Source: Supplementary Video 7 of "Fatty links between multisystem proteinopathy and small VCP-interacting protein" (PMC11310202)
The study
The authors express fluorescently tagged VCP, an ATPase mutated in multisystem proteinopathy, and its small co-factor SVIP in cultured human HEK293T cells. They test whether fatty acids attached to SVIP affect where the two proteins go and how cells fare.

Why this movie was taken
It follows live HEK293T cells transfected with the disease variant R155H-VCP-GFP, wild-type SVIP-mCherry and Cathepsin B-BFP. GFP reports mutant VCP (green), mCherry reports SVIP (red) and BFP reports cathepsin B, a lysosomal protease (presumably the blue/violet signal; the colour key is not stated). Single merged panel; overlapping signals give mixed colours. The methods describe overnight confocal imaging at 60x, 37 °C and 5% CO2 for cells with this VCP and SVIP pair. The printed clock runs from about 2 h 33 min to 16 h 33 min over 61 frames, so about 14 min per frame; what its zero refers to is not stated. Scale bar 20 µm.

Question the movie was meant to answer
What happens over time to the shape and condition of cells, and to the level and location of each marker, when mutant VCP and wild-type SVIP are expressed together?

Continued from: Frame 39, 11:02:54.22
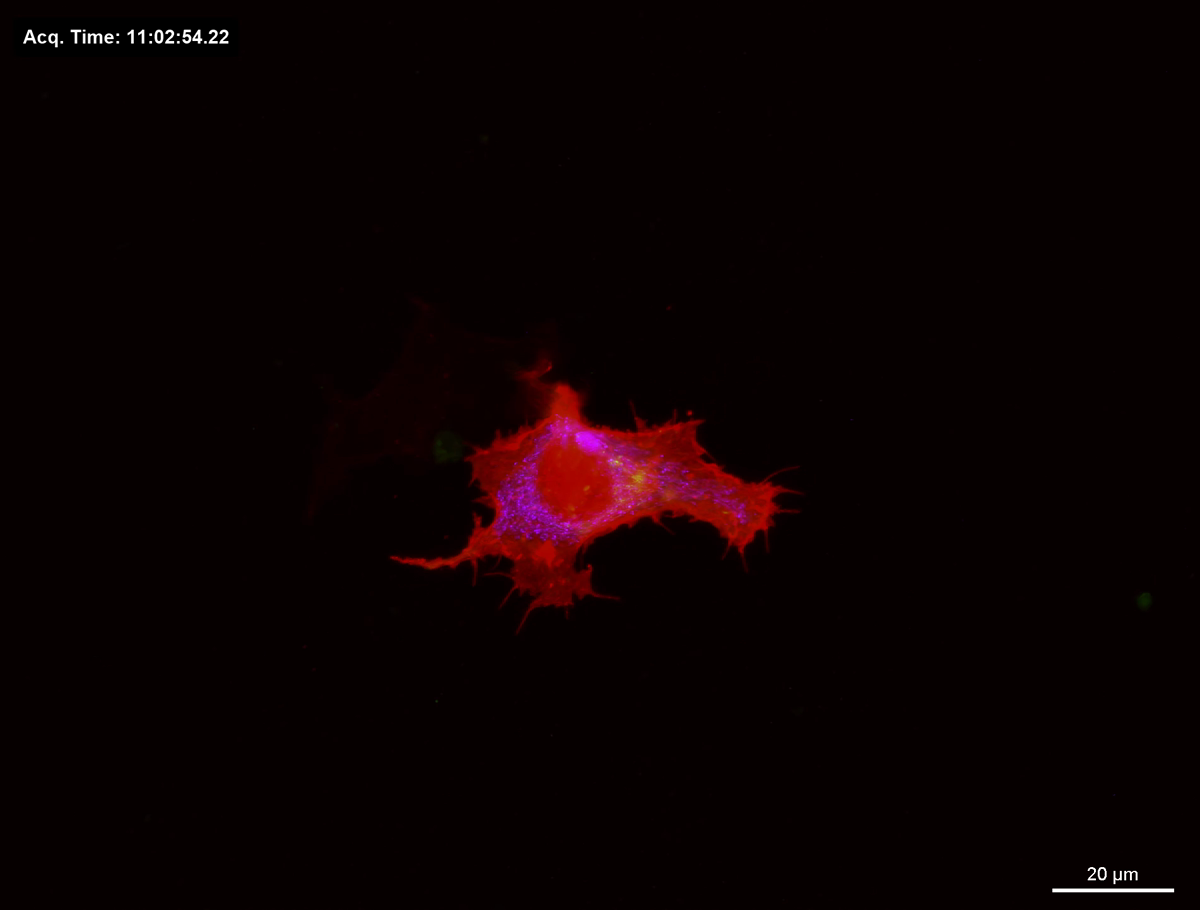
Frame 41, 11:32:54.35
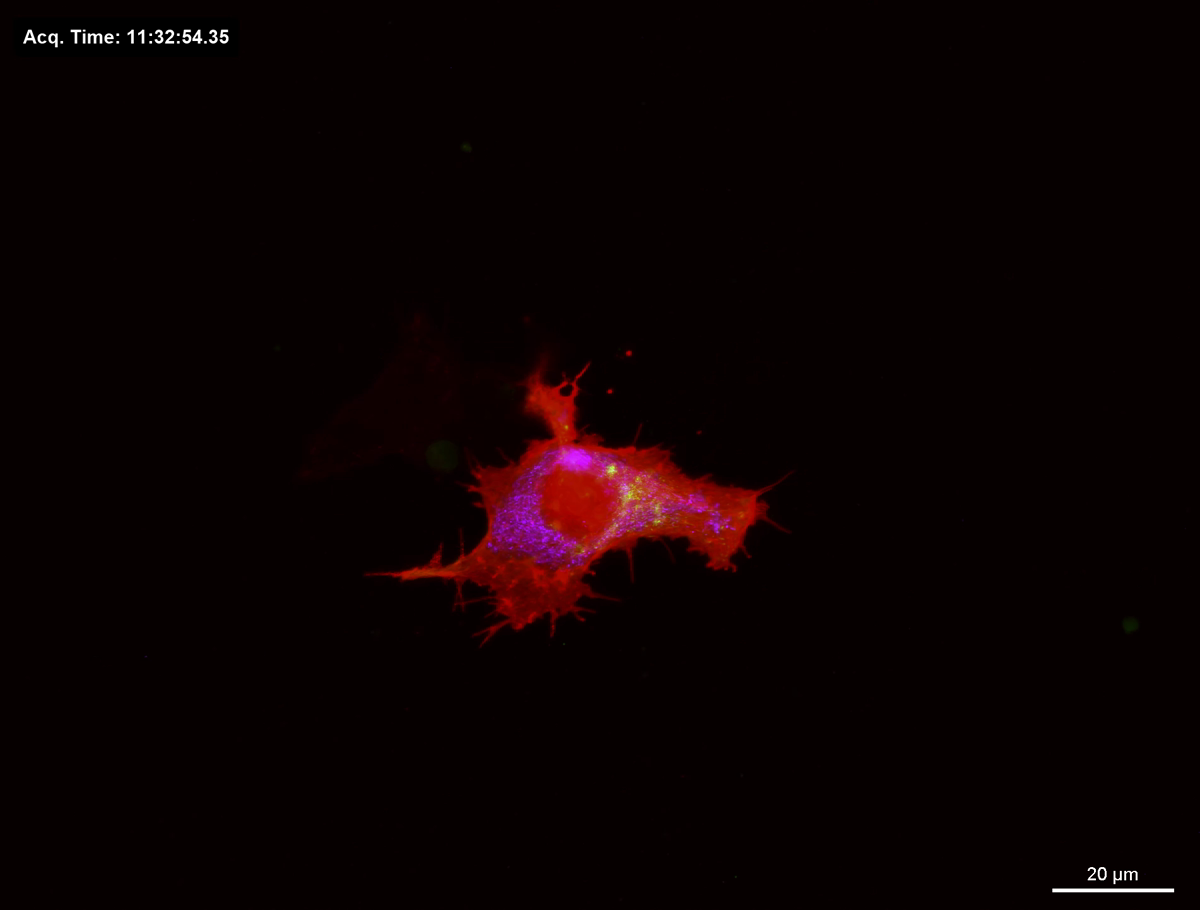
The cell is turning its hazy juxtanuclear VCP patch into several discrete foci, extending the rise first seen around 10:48. By 11:18 VCP-GFP forms two or three bright clusters beside the nucleus. By 11:33 these are more numerous and granular, reaching into the long arm, with finer specks along the lower nuclear edge and in the upper process. Mutant VCP gathering on membranes or protein deposits, or early aggregation, could explain this. The quick gain makes slowly accumulating autofluorescence less likely, without excluding it.

Most foci lie among, rather than clearly on, the cathepsin B puncta, which remain densest on the opposite side of the nucleus, so lysosomal recruitment is not shown. SVIP overlaps the foci but is widespread. The compact cathepsin B-rich body persists at the nuclear edge, separate from the VCP clusters.

The cell remains motile: the upper process extends and forks, the lower lamella widens, and the corner near the arm withdraws. Small SVIP-positive particles outside that margin are probably retraction remnants or shed vesicles. The cell does not round or bleb as the foci form.

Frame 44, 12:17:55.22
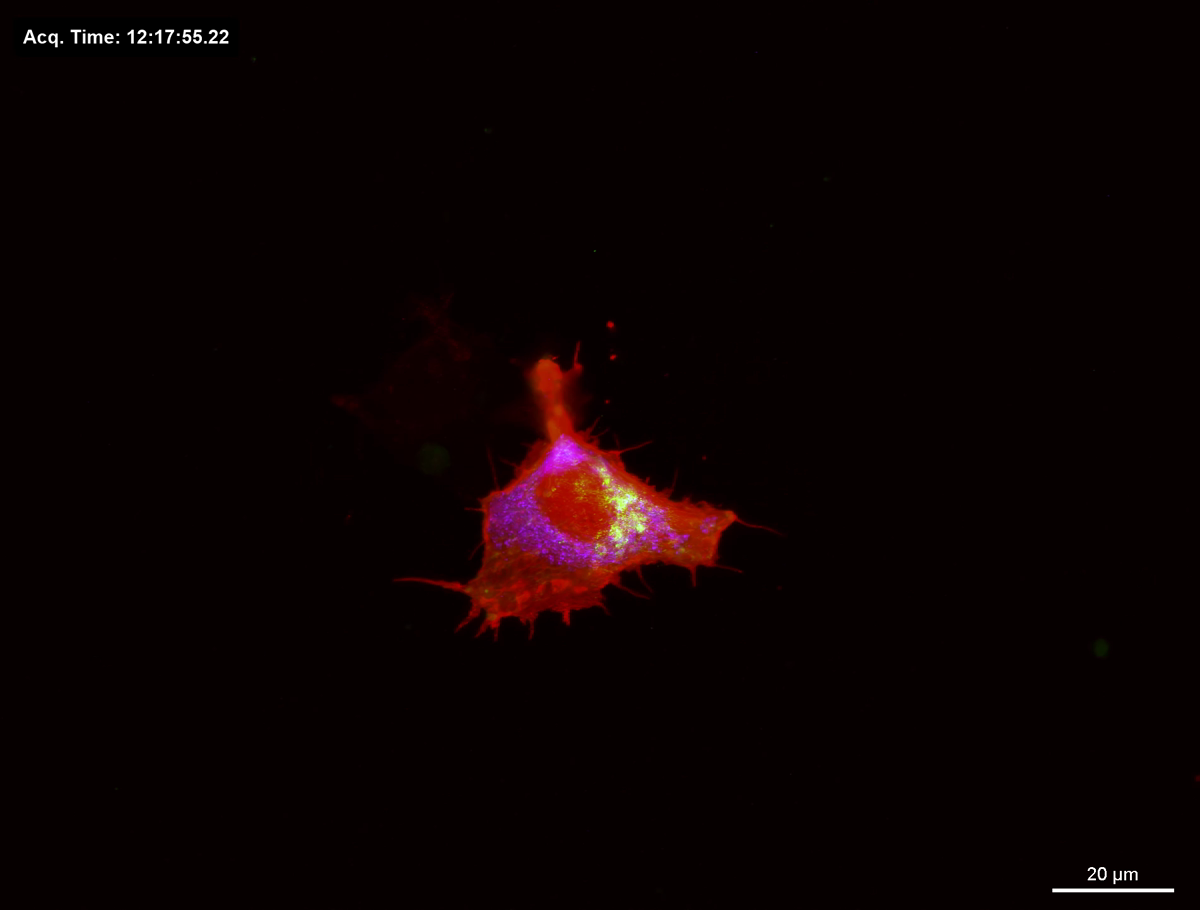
The cell is concentrating mutant VCP into a bright juxtanuclear crescent. The separate VCP-GFP foci brighten at each step and by 12:03 to 12:18 form a nearly continuous granular band along the nuclear edge facing the long arm. A weaker VCP haze also appears in the arm, lower lamella and upper process, suggesting that the cytosolic pool is rising too, so continued synthesis probably feeds the deposit. The band stays granular rather than becoming one smooth inclusion, which fits VCP on clustered vesicles or many small aggregates moved inward along microtubules.

Parts of the band now mix with cathepsin B and SVIP signal, so some VCP may lie on or against lysosomes. Most cathepsin B puncta, densest across the nucleus, still lack obvious VCP, arguing against uniform lysosomal recruitment. The compact cathepsin B-rich body is drawn into a wedge at the base of the upper process, still mostly free of VCP.

The arm shortens and the body becomes more triangular, yet filopodia persist without rounding or blebbing, so VCP accumulation has not visibly compromised adhesion.

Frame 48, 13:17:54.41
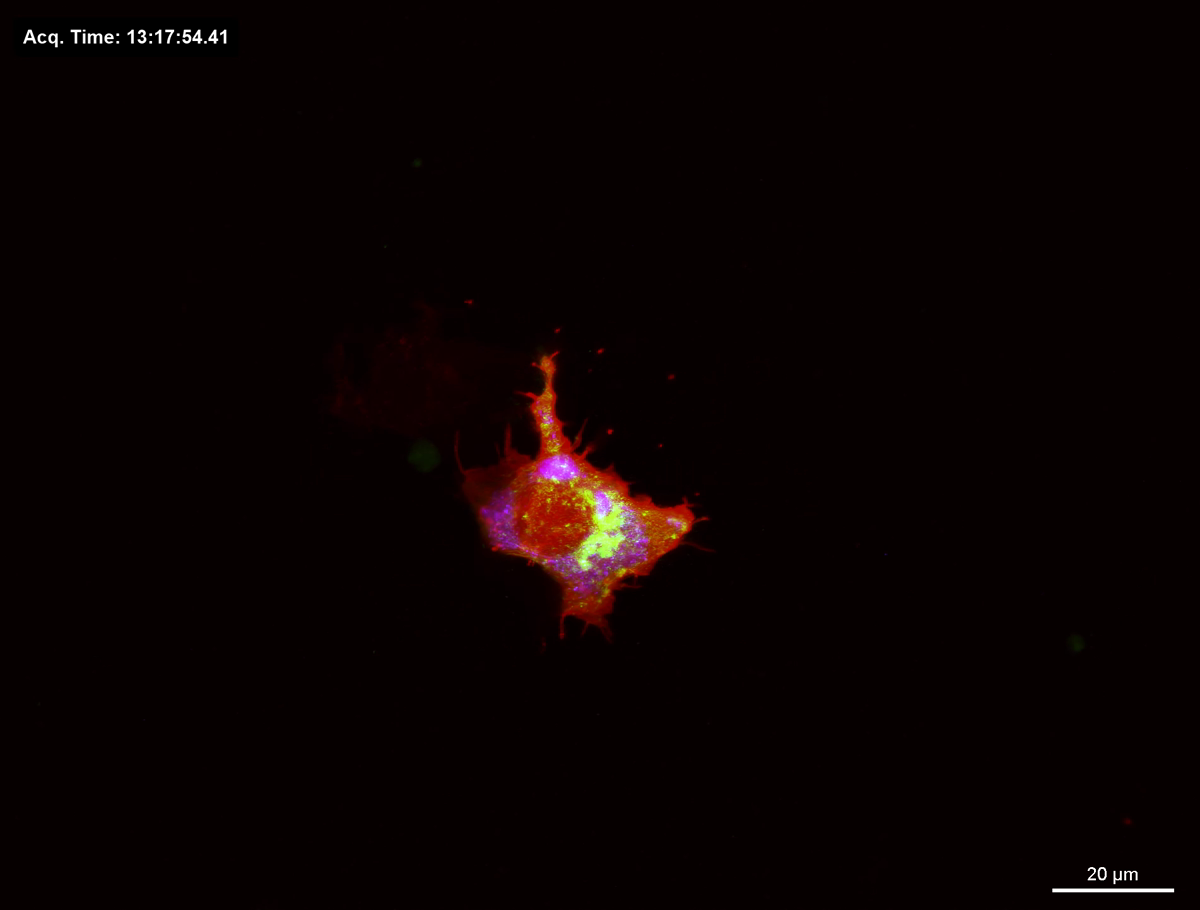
The cell packs mutant VCP into a dense, lobed juxtanuclear mass while abruptly losing about a quarter of its spread area. VCP-GFP foci thicken step by step and merge from about 13:03 into a deposit roughly 14 µm long by 13:18, which fits aggresome-like gathering or tightly clustered VCP-bearing membranes, though near-saturated signal could hide remaining granules. VCP specks also appear in the upper process and, increasingly, over the nucleus, so the pool is still growing and not all of it is swept inward.

The lower lamella holds until 12:48, then withdraws within one 15 min frame interval, taking the footprint from about 1020 to 760 µm² and leaving SVIP-positive threads at its old margin: adhesions probably released under cortical tension. One corner persists as a short arm, and a small filopodia-bearing lamella appears on the opposite flank by 13:18, so this is partial contraction without blebbing; toxicity is possible but unproven.

The cathepsin B-rich wedge becomes a compact cap about 6 µm wide that stays VCP-poor. A second such patch emerges against the VCP mass by 13:03, and VCP-GFP over it is about as bright as in the mass around it, so the two overlap in this projection, though stacking could explain that. Cathepsin B puncta also enter the upper process among VCP specks.

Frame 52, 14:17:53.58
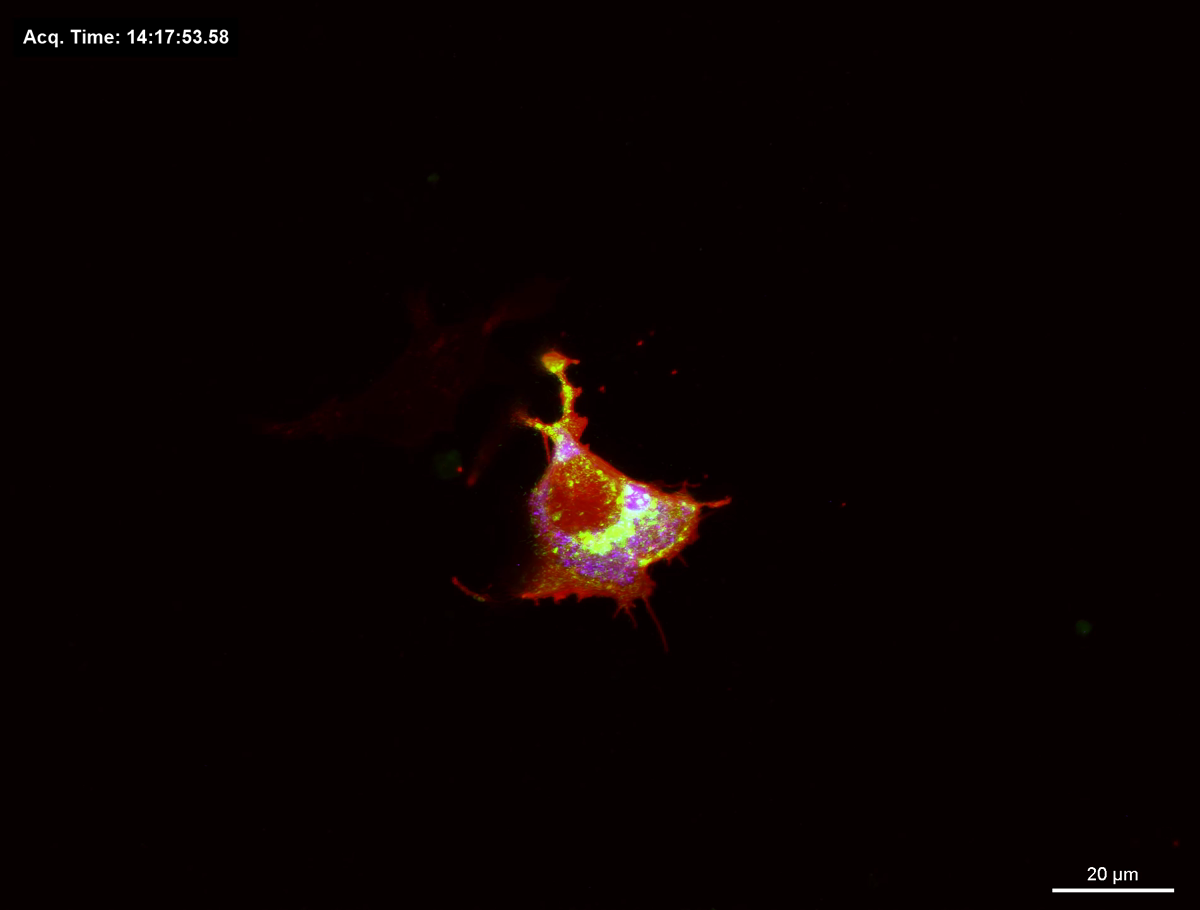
The cell redistributes mutant VCP around its nucleus and partly rebuilds its adhesions, arguing against steady collapse. The juxtanuclear VCP-GFP mass bends along the lower nuclear edge and stays granular at its borders. Specks over the nucleus are prominent until 14:03, then thin out centrally as granules line its rim, so they probably lay above or below it. VCP granules also line the outer margin and fill the upper process, so inward gathering remains incomplete.

The second cathepsin B patch brightens and enlarges against the VCP mass, with strong VCP signal over it, while the cap at the upper process shrinks by 14:18. Lysosome or Golgi membranes may be repositioning beside the deposit, but VCP entry into them is unproven.

The left flank withdraws into a thread, and the upper process thins and forks. The footprint falls to about 640 µm² by 13:48, then recovers to about 720 µm² by 14:03 as a filopodia-fringed lamella spreads below and persists, without blebbing.

The dim SVIP neighbour elongates away from the unchanging rounded GFP patch outside the cell, so that patch is more likely debris than part of the neighbour.

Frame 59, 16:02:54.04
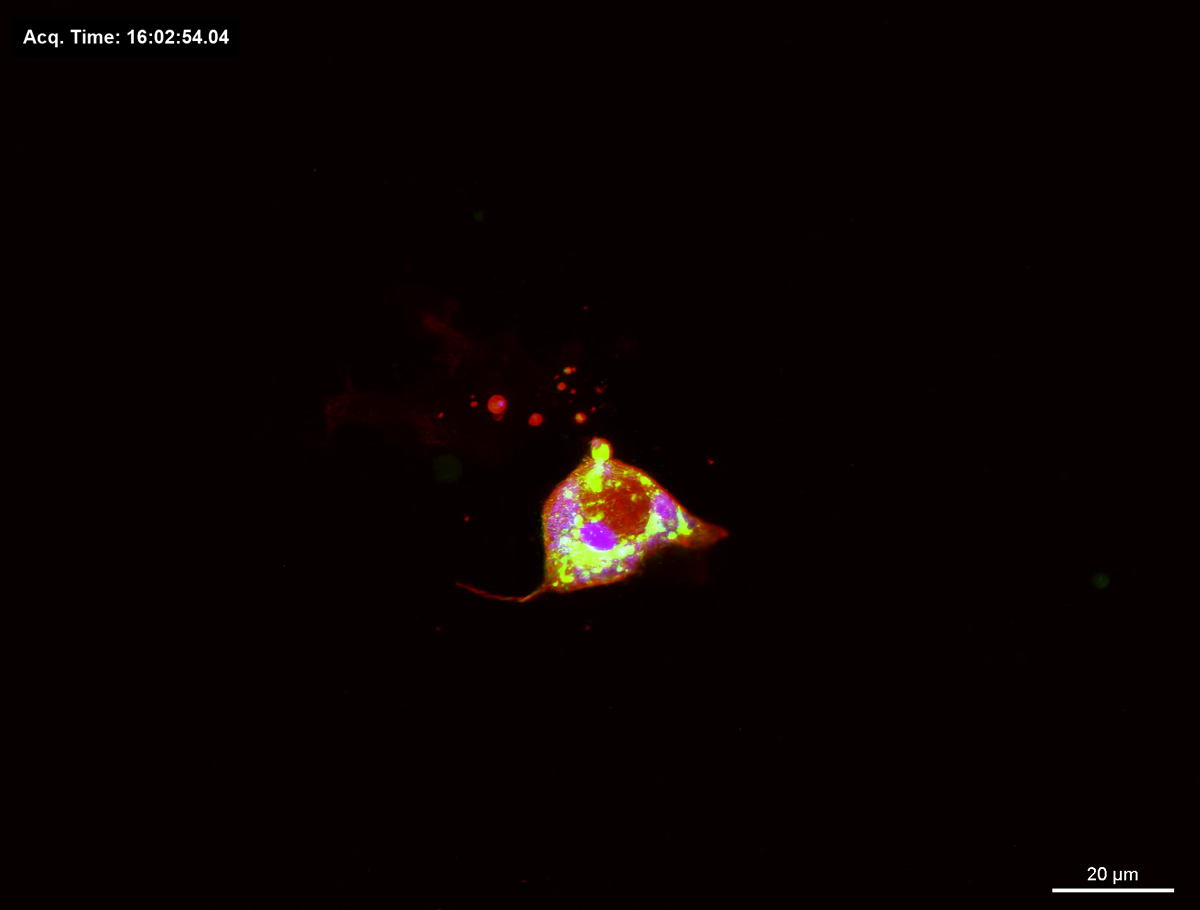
The cell now loses its spread form and sheds part of its cytoplasm, the clearest decline so far. The filopodia-fringed lamella withdraws mostly between 14:33 and 15:03, leaving a compact, smoother body, so the recovery of adhesion was short-lived. The forked upper process becomes thin and beaded. Between 15:33 and 15:48 its side branch gives way to separate SVIP-rich spheres, the largest nearly 4 µm wide with VCP and a cathepsin B punctum inside, and by 16:03 the main branch is reduced to a VCP-filled knob amid more fragments. Within 15 min of appearing, that sphere loses about four fifths of its VCP-GFP but keeps its SVIP and its punctum. VCP probably leaks out or is degraded or quenched, while lipid-anchored SVIP stays on the membrane. Membrane tension plus cytoskeletal failure probably drives this pearling. Early apoptosis is possible, but the body does not bleb broadly.

Mutant VCP shifts from its single juxtanuclear mass into coarser, rounded bodies around the nucleus and in the lower cytoplasm, consistent with coalescing deposits or swollen VCP-bearing compartments. A new compact, VCP-poor cathepsin B body becomes distinct at 15:33 and is about 6 µm wide by 16:03, while the older patch on the other side of the nucleus persists; enlarged or clustered lysosomes, or Golgi-held enzyme, could form them. The nuclear zone changes little in size and is partly covered by deposits.

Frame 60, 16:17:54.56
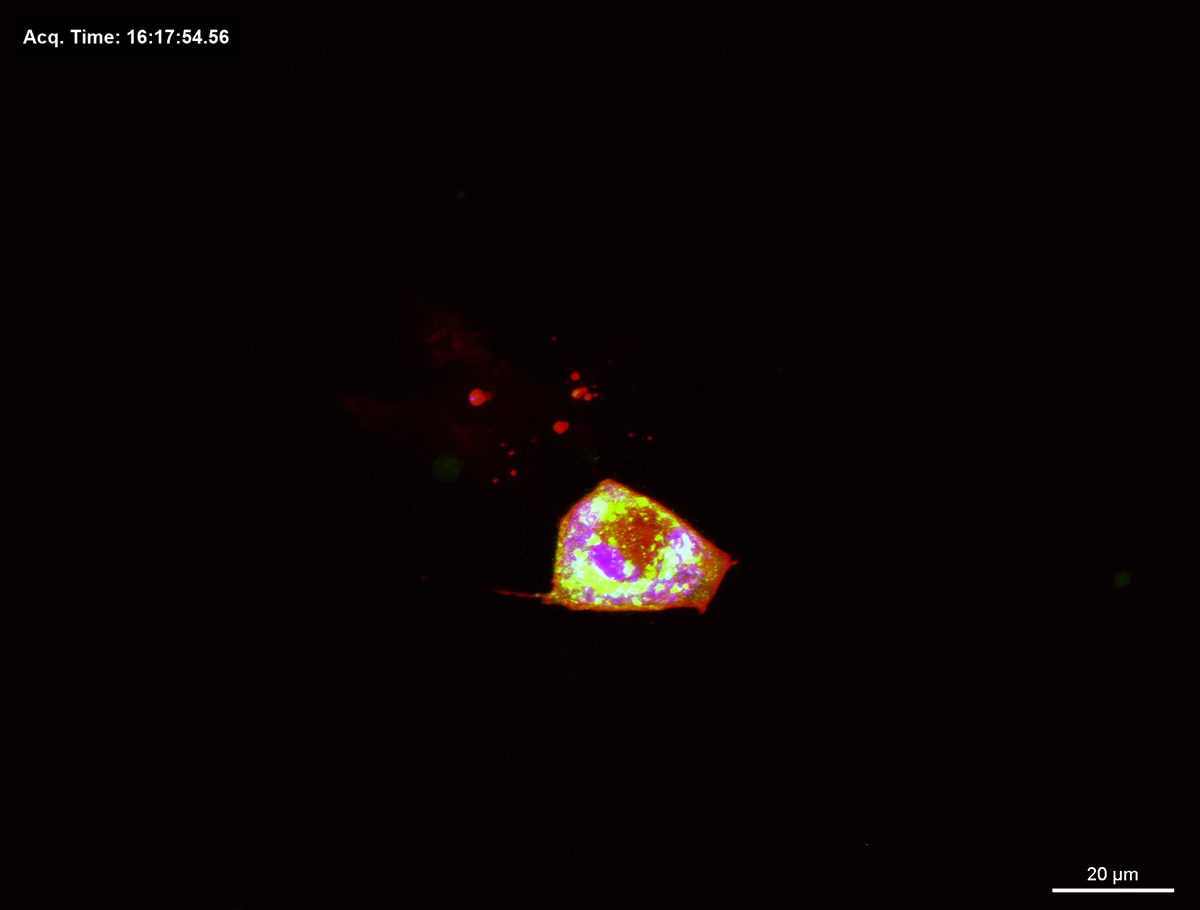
The cell survives the loss of its upper process and reshapes without collapsing further. The VCP-filled knob is gone and its stump is now a smooth corner, most simply because the knob was pulled back into the body, though detachment between frames is possible. The lower flank fills out, turning the narrow arm into a broad edge with two pointed corners. The footprint rises only about 5%, to roughly 505 µm², and hazy lamella lay below the arm one frame earlier, so part of this apparent spreading may be material coming into focus. Straight, SVIP-rich margins suggest cortical tension held at adhesions, while the trailing tether shortens. The shed spheres stay separate and shift position; the largest still carries its cathepsin B punctum, so a lysosome probably left with it.

Mutant VCP remains in coarse perinuclear deposits. More of them now overlap cathepsin B and SVIP, especially beside the nucleus, but all three signals jump together in this frame, which a thicker cell or a focus change would explain, and VCP is near saturation. The large cathepsin B body persists, mostly VCP-poor, with a mixed patch at one end, so lysosomal entry is still unproven.

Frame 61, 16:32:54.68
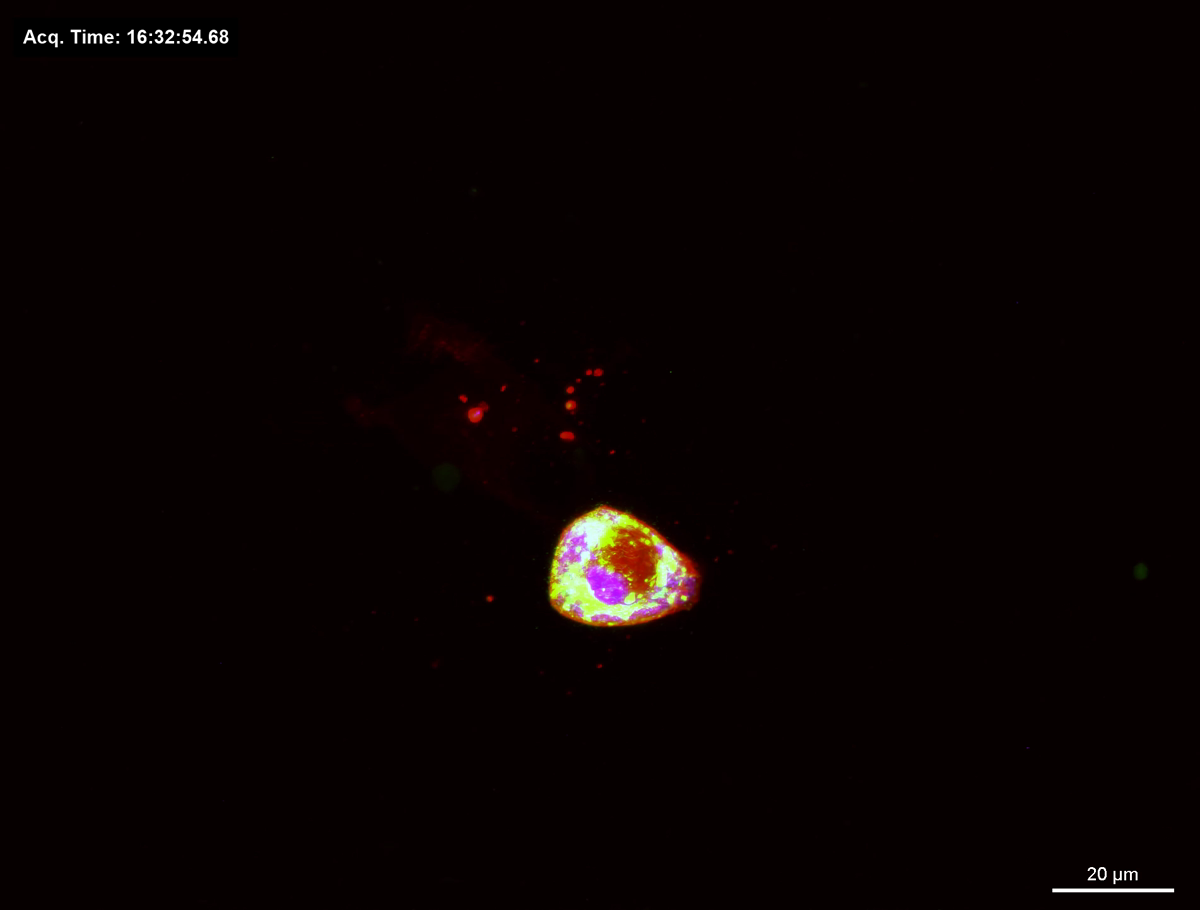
The cell releases its remaining anchors and rounds up. Both pointed corners and the trailing tether are gone, leaving a smooth, egg-shaped body about 26 by 20 µm; its footprint falls by a fifth in one frame interval. Small SVIP-positive particles now lie beyond the old corners and near the former tether, probably membrane left as adhesions tore free. Cortical contraction outpacing adhesion would explain this. Stress, early death or pre-mitotic rounding are possible, but the nuclear zone stays distinct and the cell does not bleb, so death is not shown.

Mutant VCP packs into a near-continuous mass around the nuclear zone and the large cathepsin B body, and fewer specks lie over the nucleus. Rounding alone could crowd these deposits together. The cathepsin B body stays mostly VCP-poor inside, with mixed signal at its rim and one bright speck within, favouring close apposition over bulk entry of VCP into lysosomes. Elsewhere most cathepsin B-bright cytoplasm now also carries VCP signal, which crowding in a thick, rounded cell could produce. One cell without a matched control cannot tie this decline to the VCP–SVIP pair.

